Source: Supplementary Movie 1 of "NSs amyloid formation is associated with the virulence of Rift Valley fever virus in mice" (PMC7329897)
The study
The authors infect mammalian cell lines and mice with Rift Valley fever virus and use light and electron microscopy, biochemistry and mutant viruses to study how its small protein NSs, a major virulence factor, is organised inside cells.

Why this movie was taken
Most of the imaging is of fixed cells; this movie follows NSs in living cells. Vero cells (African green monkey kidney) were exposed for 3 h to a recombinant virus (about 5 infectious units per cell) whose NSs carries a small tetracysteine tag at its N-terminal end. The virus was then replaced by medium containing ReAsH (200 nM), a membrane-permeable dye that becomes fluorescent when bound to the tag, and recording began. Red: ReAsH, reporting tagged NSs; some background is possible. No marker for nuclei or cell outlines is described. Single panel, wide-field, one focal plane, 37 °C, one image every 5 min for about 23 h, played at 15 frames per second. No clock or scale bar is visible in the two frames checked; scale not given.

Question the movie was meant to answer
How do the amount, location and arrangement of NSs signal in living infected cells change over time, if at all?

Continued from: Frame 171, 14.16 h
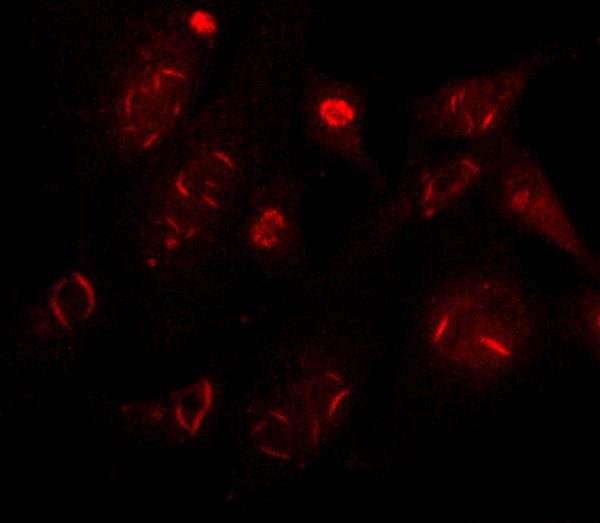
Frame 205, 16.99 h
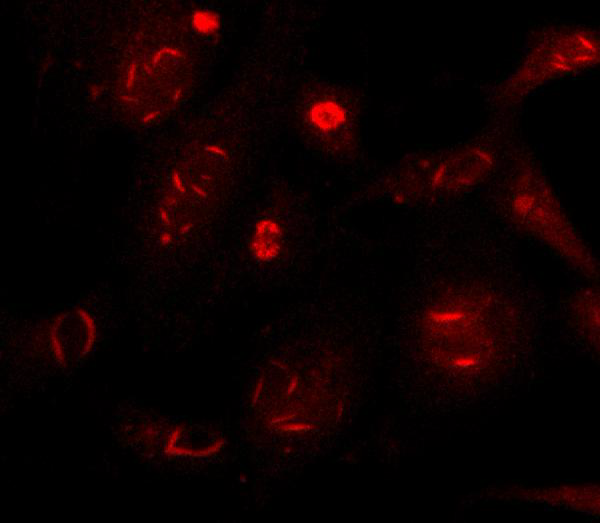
NSs filaments are now mostly being carried and reoriented by their host cells, with little visible lengthening, about 17.2 to 20 h after virus was added. The upper right cell migrates away, mostly after 15.07 h, and takes its cluster of short fibres along. In the elongated cell it passed, fibres stay at the edges of one oval zone while a dot outside drifts off and partly returns. This adds to the case that an enclosed compartment, probably the nucleus, holds them.

The paired cell's narrow loop turns sideways by 15.57 h and reopens into a hook, so its closing at 14.16 h was reversible. The large cell's filaments keep rocking, swing by more than a quarter turn in the last 15 min, and end nearly parallel, again indicating they are carried together but not rigidly fixed to each other.

The upper daughter's cluster clears at its centre into a bright ring, while the lower daughter's narrows and brightens without long fibres. Total cluster signal rises by at least 15 to 25%, so NSs is probably still accumulating and not merely compacting. The right-hand diffuse cell still has only a compact patch, so high diffuse signal does not guarantee filament assembly.

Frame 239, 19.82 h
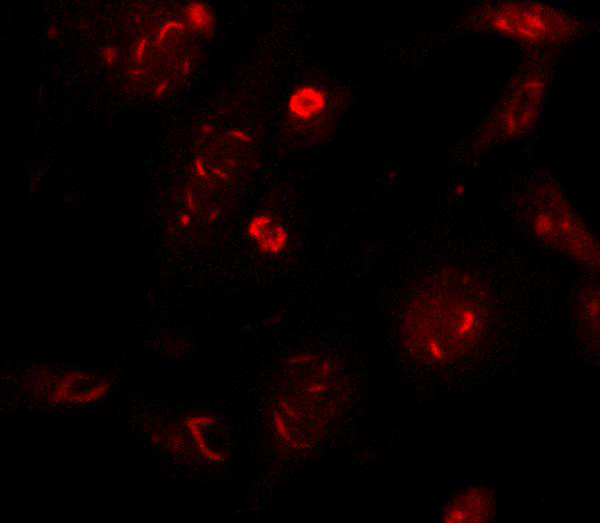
NSs filaments, about 20 to 22.8 h after virus was added, have become lasting cargo that moves with the cells, with no convincing further growth. The elongated cell withdraws its trailing end and carries its edge-bound fibres away, while the outside dot lags and is clear of the visible cell body by about 18.4 h. That dot is probably a vesicle or membrane remnant, so the fibres' confinement again favours a nucleus. The upper right cell reverses course and brings its fibre cluster back. A new cell crawls in at the bottom at about 18 h already carrying a closed, thick NSs ring, which later partly leaves view or focus. Circular as well as linear NSs assemblies are reported in infected Vero E6 cells (PMC13012112).

The large cell's filaments swing through another quarter turn by about 17.25 h, rock, then lose their parallel alignment from 18.9 h inside a sharply bounded round zone. They look shorter and stubbier, probably from tilting or compaction; disassembly is possible.

The upper daughter keeps its bright ring, and the lower one's cluster becomes a gapped coil. NSs may surround nucleoli or other excluded material there. The right-hand diffuse cell still builds no fibres.

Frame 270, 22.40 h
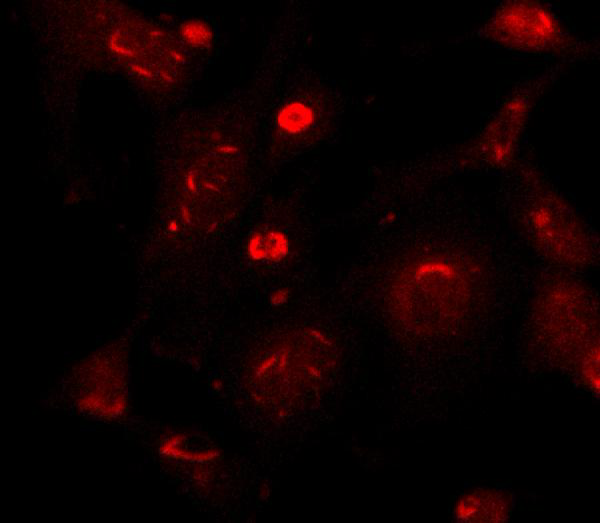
The host cells are turning whole sets of NSs filaments as units, about 22.8 to 25.4 h after virus was added, most clearly in the large cell. Its two filaments swing together by 20.23 h, meet end to end, and from about 20.7 h appear as one curved bundle about as long as both together. The bundle travels roughly half a turn around the edge of the round zone by 22.40 h without coming apart. Joining could unite them, though lasting overlap in one focal plane could look similar. The long, bright bundle makes the disassembly I allowed at 19.82 h less likely. Several fibres in the cell below also reorient together. Cytoskeletal motors turning nuclei would explain this, though no marker confirms nuclei.

The left paired cell's loop folds mostly after 20.65 h and becomes a smeared patch as the cell turns triangular, so tilting or squeezing is likelier than filament loss. The bottom cell shows its ring again from about 20.6 h. Because it carried a ring on arrival at 18 h, this is an existing assembly returning to view, not late assembly. The right-hand diffuse cell still lacks fibres, keeping one compact patch and a small dot.

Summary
Rift Valley fever virus makes NSs in the cytoplasm; other work shows NSs enters the nucleus, forms filaments and suppresses host transcription. ReAsH reports tagged NSs plus background. Until about 2.25 h (some 5 h after virus was added), the Vero cells showed mainly a shared, fluctuating signal, probably mostly dye. From then, one elongated cell gained patches that stayed in place and became its first filament, so they probably were early NSs.

From about 3.75 to 5.66 h, individual cells gained streaks that persisted and lengthened. By 8.49 h, the paired cells' streaks had become fewer, thicker arcs, probably through growth and bundling. One rounded cell divided between 6.25 and 6.5 h. Late-starting tall cells formed puncta from about 8.3 and 9.3 h, then fibres. The central cell's haze fell by about a third while fibres grew, suggesting soluble NSs joined assemblies; the upper cell's haze did not fall.

After about 14 h, most fibres lengthened little but moved and turned with their cells. The two daughters of the division built dense rings or lobes, and one diffuse cell kept a single compact patch. Filaments confined to oval zones suggest nuclei.

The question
The movie answers the question partly. Arrangement is the clearest part: NSs signal goes from undetectable or diffuse to puncta, then lasting filaments, at different times in different cells (2.41, 5.66, 8.49 and 11.32 h). Filaments remain to the end, although their positions and orientations change (22.40 h).

Amount appears to rise and then level off: signal over the whole field climbs about fivefold between 1 and 12 h and changes little afterwards, although the daughters' clusters keep brightening. Dye uptake, rounding, cells entering view, focus and clipped bright pixels prevent a measure of NSs concentration.

Location is least certain. Oval or round confining zones that turn as units favour nuclei, and in fixed mouse brain from the same study curved NSs rods lie within or along Hoechst-labelled nuclei. In this movie there is no nuclear marker, so import and nuclear assembly are not shown. Nor is there an uninfected or untagged control.

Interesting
First, the large cell's filaments turned together by about half a turn near 7 h, reversed several times, and later joined or overlapped as one bundle that travelled around a round zone. Motors may turn the nucleus. I am confident of the motion, less so of its cause. Nuclear and lamina markers, with dynein or microtubule inhibition, would test this.

Second, both daughters of the division made dense rings and lobes from about 9.3 h rather than separate long fibres. Circular forms are known in Vero E6 cells (PMC13012112), but both sisters making compact ones suggests that small nuclei, excluded nucleoli or recent mitosis shape assembly. I am confident of pattern and lineage, not of cause. Nucleolar and chromatin markers and synchronised cells would help.

Third, the right-hand cell kept one compact patch in a bright, diffuse body for over 14 h while others nucleated many fibres. Nucleation may be a chance, rate-limiting step, or host factors may block elongation; dye background is possible. Confidence is low to moderate. Measuring NSs per cell, with untagged-virus controls, and photobleaching would separate soluble NSs from dye and show whether fibres exchange subunits.

